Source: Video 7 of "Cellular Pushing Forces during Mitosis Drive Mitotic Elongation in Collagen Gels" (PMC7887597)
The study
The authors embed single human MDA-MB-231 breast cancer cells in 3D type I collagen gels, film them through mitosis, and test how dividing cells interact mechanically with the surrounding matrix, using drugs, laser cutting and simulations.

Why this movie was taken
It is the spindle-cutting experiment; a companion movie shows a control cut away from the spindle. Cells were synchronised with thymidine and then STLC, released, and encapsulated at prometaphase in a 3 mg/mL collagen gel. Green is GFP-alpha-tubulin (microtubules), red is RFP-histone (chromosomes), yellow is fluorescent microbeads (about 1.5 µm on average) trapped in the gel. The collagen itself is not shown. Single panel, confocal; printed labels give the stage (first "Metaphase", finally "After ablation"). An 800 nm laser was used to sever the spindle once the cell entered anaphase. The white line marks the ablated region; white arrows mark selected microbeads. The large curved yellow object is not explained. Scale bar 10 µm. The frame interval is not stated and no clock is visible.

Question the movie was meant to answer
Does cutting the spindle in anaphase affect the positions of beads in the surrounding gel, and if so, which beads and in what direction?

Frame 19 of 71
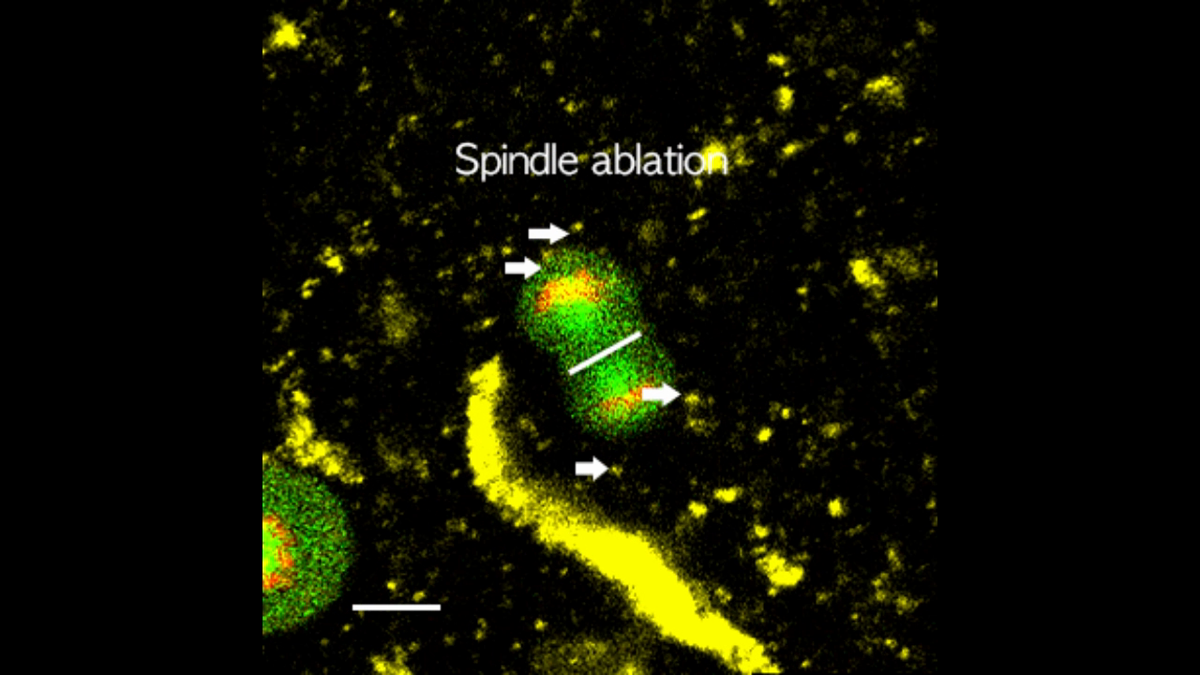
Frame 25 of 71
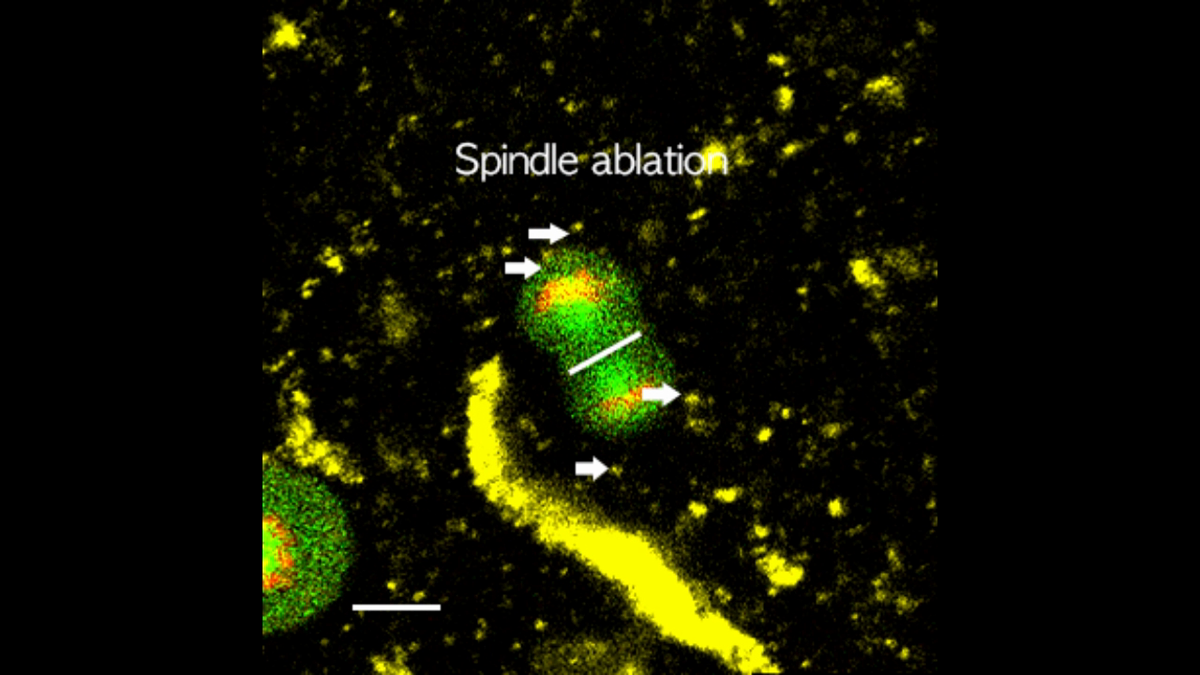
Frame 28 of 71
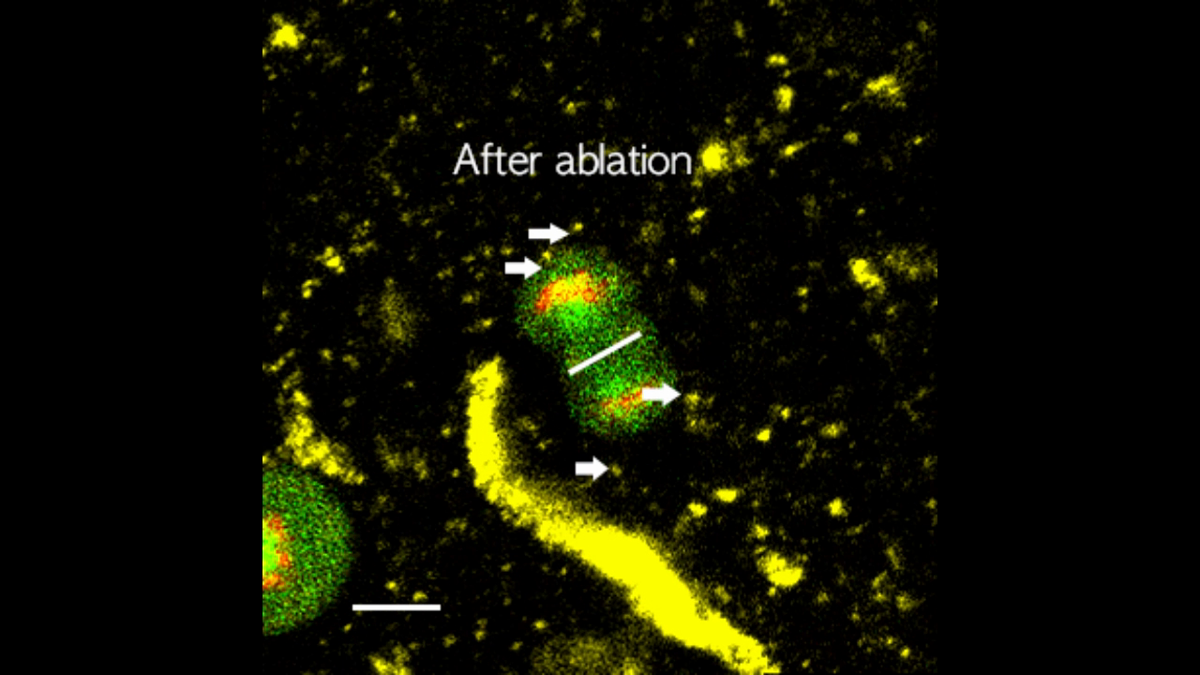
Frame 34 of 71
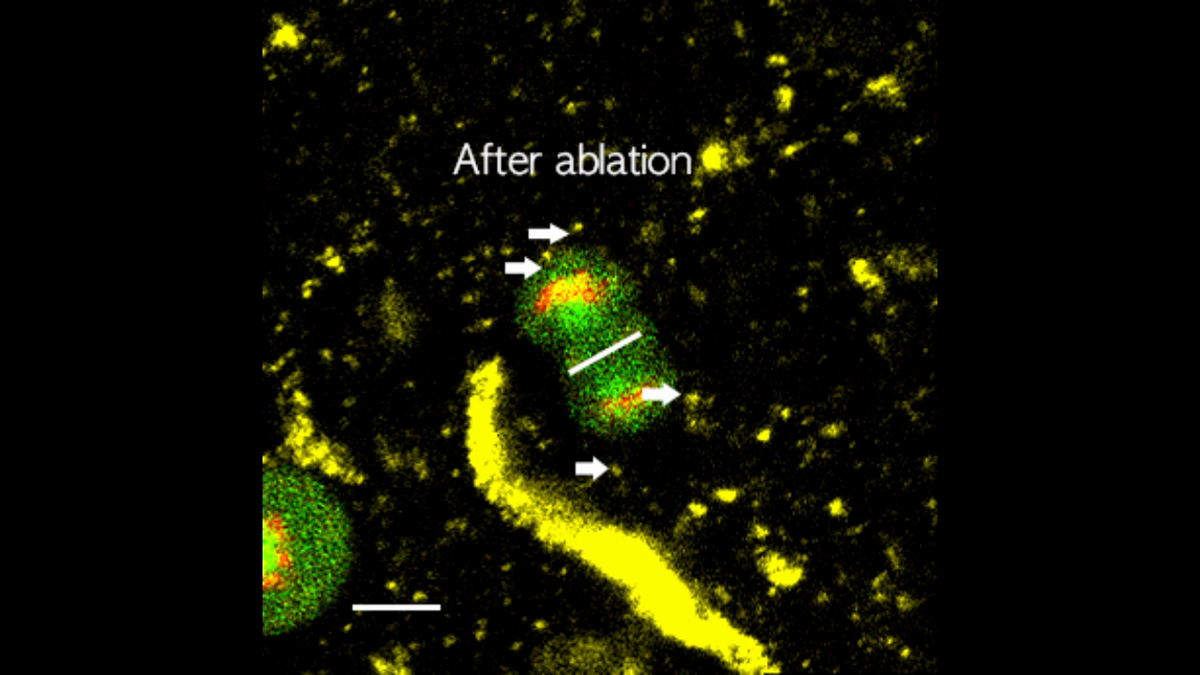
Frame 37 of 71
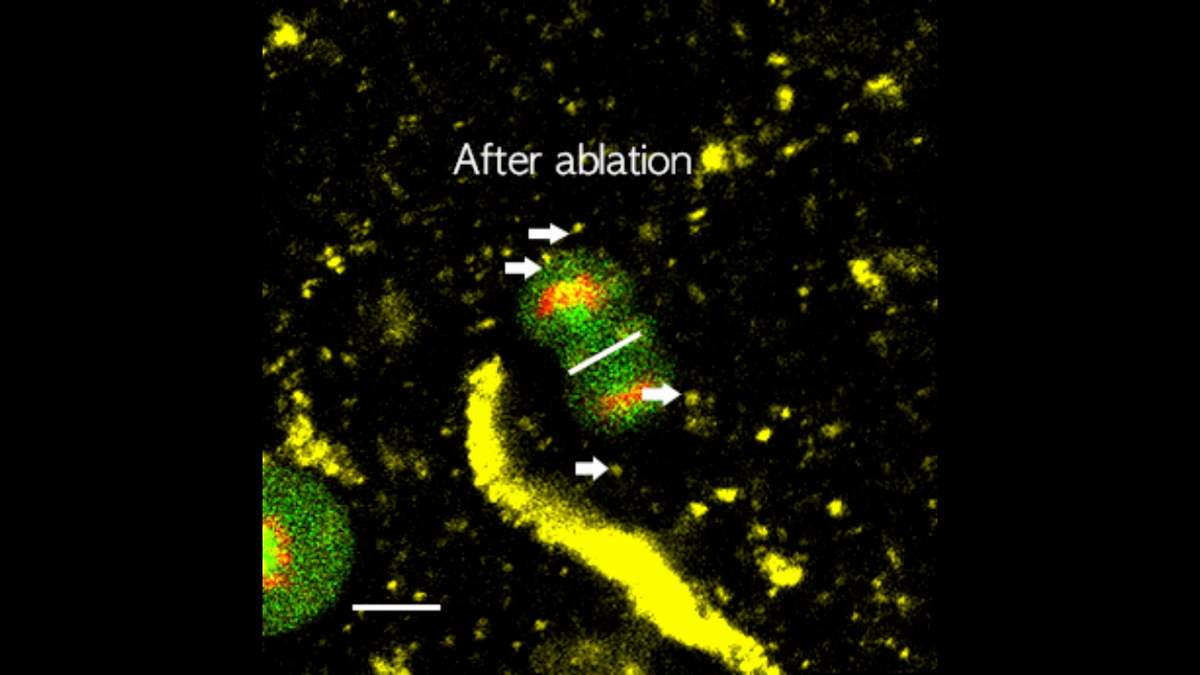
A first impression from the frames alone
Half-spindles fall back toward each other after the midzone is cut, instead of stalling or separating faster. Seen: after the cut the chromatid sets go from about 14 to about 12 µm apart over successive distinct images, both moving inward, with no midzone rebuilt. Established: in some cells, damaging the central spindle speeds pole separation because cortical pulling dominates. Inference: here the midzone acts as a strut under compression, and something (stretched cortex, confined cytoplasm or gel) pushes the halves back. Astral pulling, if present, is too weak to hold them apart. Confinement in collagen may shift the balance from cortical pulling to midzone pushing, which could be tested directly. Poles are not labelled, so relaxation of chromatids toward the cut cannot be fully separated from movement of whole half-spindles.

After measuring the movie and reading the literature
Cut spindle halves fall back toward each other
In the one filmed cell whose spindle was cut by laser, the two chromosome sets drifted about 1.8 µm back toward each other, a shortening that the source paper already plots for its whole group of cut cells.

Cutting the midzone of an anaphase spindle tells whether it was pushing the halves apart or holding them back. In the one filmed cell, the chromosome sets fall back toward each other.

What cannot be tested comes first. Poles are unlabelled, there is one plane, no cell was cut outside gel, and no control matches the damage done by the cut. The mechanism is therefore inferred.

What is seen: the film holds eight different images. The chromatid sets are 13.2 µm apart at the cut, 13.3 µm in the next image, then 12.7, 12.3, 12.0 and 11.5 µm. Resampling error is about 0.2 µm per image, so the total change is real, though single steps are not resolved. Both sets move inward. Remote beads stay within about a third of a pixel, and the division axis does not rotate in the plane. In the one control-cut cell the distance stays at 14.3 to 14.4 µm. The observation holds in 1 of 1 cut cells, although the reader's 14 to 12 µm is slightly high.

A compressed midzone is the likeliest reading, at about 60%. Several measurements do not help it. In a strict bead test, 5 of 7 beads near the axis moved inward, with a mean of 0.03 µm and p = 0.45; an earlier looser pass looked better and I no longer rely on it. One of the four arrowed beads could be tracked, and it returned about 0.5 µm toward the cell. The outline shortens less than the chromosomes do, and its upper edge stays put, so chromosomes may have moved within the halves. Tubulin signal falls by about half across the cut cell while the neighbour barely changes, with heavy loss at both polar ends and histone signal retained. The control cell loses only about a tenth. Injury or general microtubule loss may thus have contributed, but this is one cell.

The source paper already reports the result. It says spindle elongation was relaxed after ablation, shows this cell with the last panel headed cell retraction, and plots normalised length at about 0.88 against 0.95. This cell's ratio is 0.87. Its model figure assigns the outward force to spindle elongation and ring contraction.

Elsewhere, laser cutting supports midzone pushing in fission yeast and diatoms and braking in worm embryos, human spindles elongate by motor-driven sliding, and needle pulling on midzone bundles shortens mammalian spindles. Only the idea that collagen shifts the balance of forces is left, and no film here tests it. I score the finding as real, already published and of low further interest.

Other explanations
1. Laser injury, leakage or general microtubule loss, with the spindle and cell collapsing as a result (about 25% as main cause; may coexist). For: 47% fall in cell GFP after the cut with a stable neighbour and retained histone signal, in 1 of 1 cut cells. Against: Video 8 cell does not shorten, but it loses only about 11% of tubulin signal (112.5 to 100.1), so it does not match the damage. 2. Chromatids relax toward the cut while poles stay (about 10%). For: outline length falls only 0.7 µm (20.40 to 19.67, 50% threshold) while chromatids close 1.8 µm, and the upper edge does not move. Against: nothing in this movie excludes it. 3. Tilt of the axis out of plane (about 5%). Single plane, not testable; tilt alone would need about 30 degrees, the in-plane angle changes less than 1 degree, and both sets remain in focus with the lower brightening. 4. Drift or repeated frames: excluded.

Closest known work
Nearest: PMC7887597 (source; opened), the same observation, cell and pushing interpretation; nothing of the main claim is left as new. PMC5192431 (Anaphase B review; opened, passages): midzone cuts in C. elegans speed the poles outward, while fission yeast and diatom cuts indicate midzone pushing; other organisms, no gel. PMC8098747 (opened, passages): human RPE-1 elongation depends on EG5 and KIF4A and asters are not crucial; depletion and drugs, no cut. PMC13081819 (preprint; opened, passages): pulling mammalian midzone bundles with a needle shortens the anaphase spindle; midzone intact. It cites Aist 1993 on resistance to astral pulling, which I could not open. PMC9018073 (opened, passages): fission yeast spindles collapse when midzone overlap is lost in ase1 deletion. PMC4557309 (abstract only, not opened): central spindle under tension from cortical pulling, the opposite balance.

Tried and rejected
Drift as the cause. Cell outline as a retraction measure: depends on fading tubulin. Tubulin centroids as pole proxies: unusable. Automatic bead tracking: a first pass gave a mean of 0.07-0.10 µm inward near the axis, but a stricter pass that excludes the cell and its edge gave 0.03 µm, p = 0.45, so I withdraw it as support. Arrowed beads: 1 of 4 trackable. Line profile: noisier. Tubulin loss as a separate finding: 1 cell only.

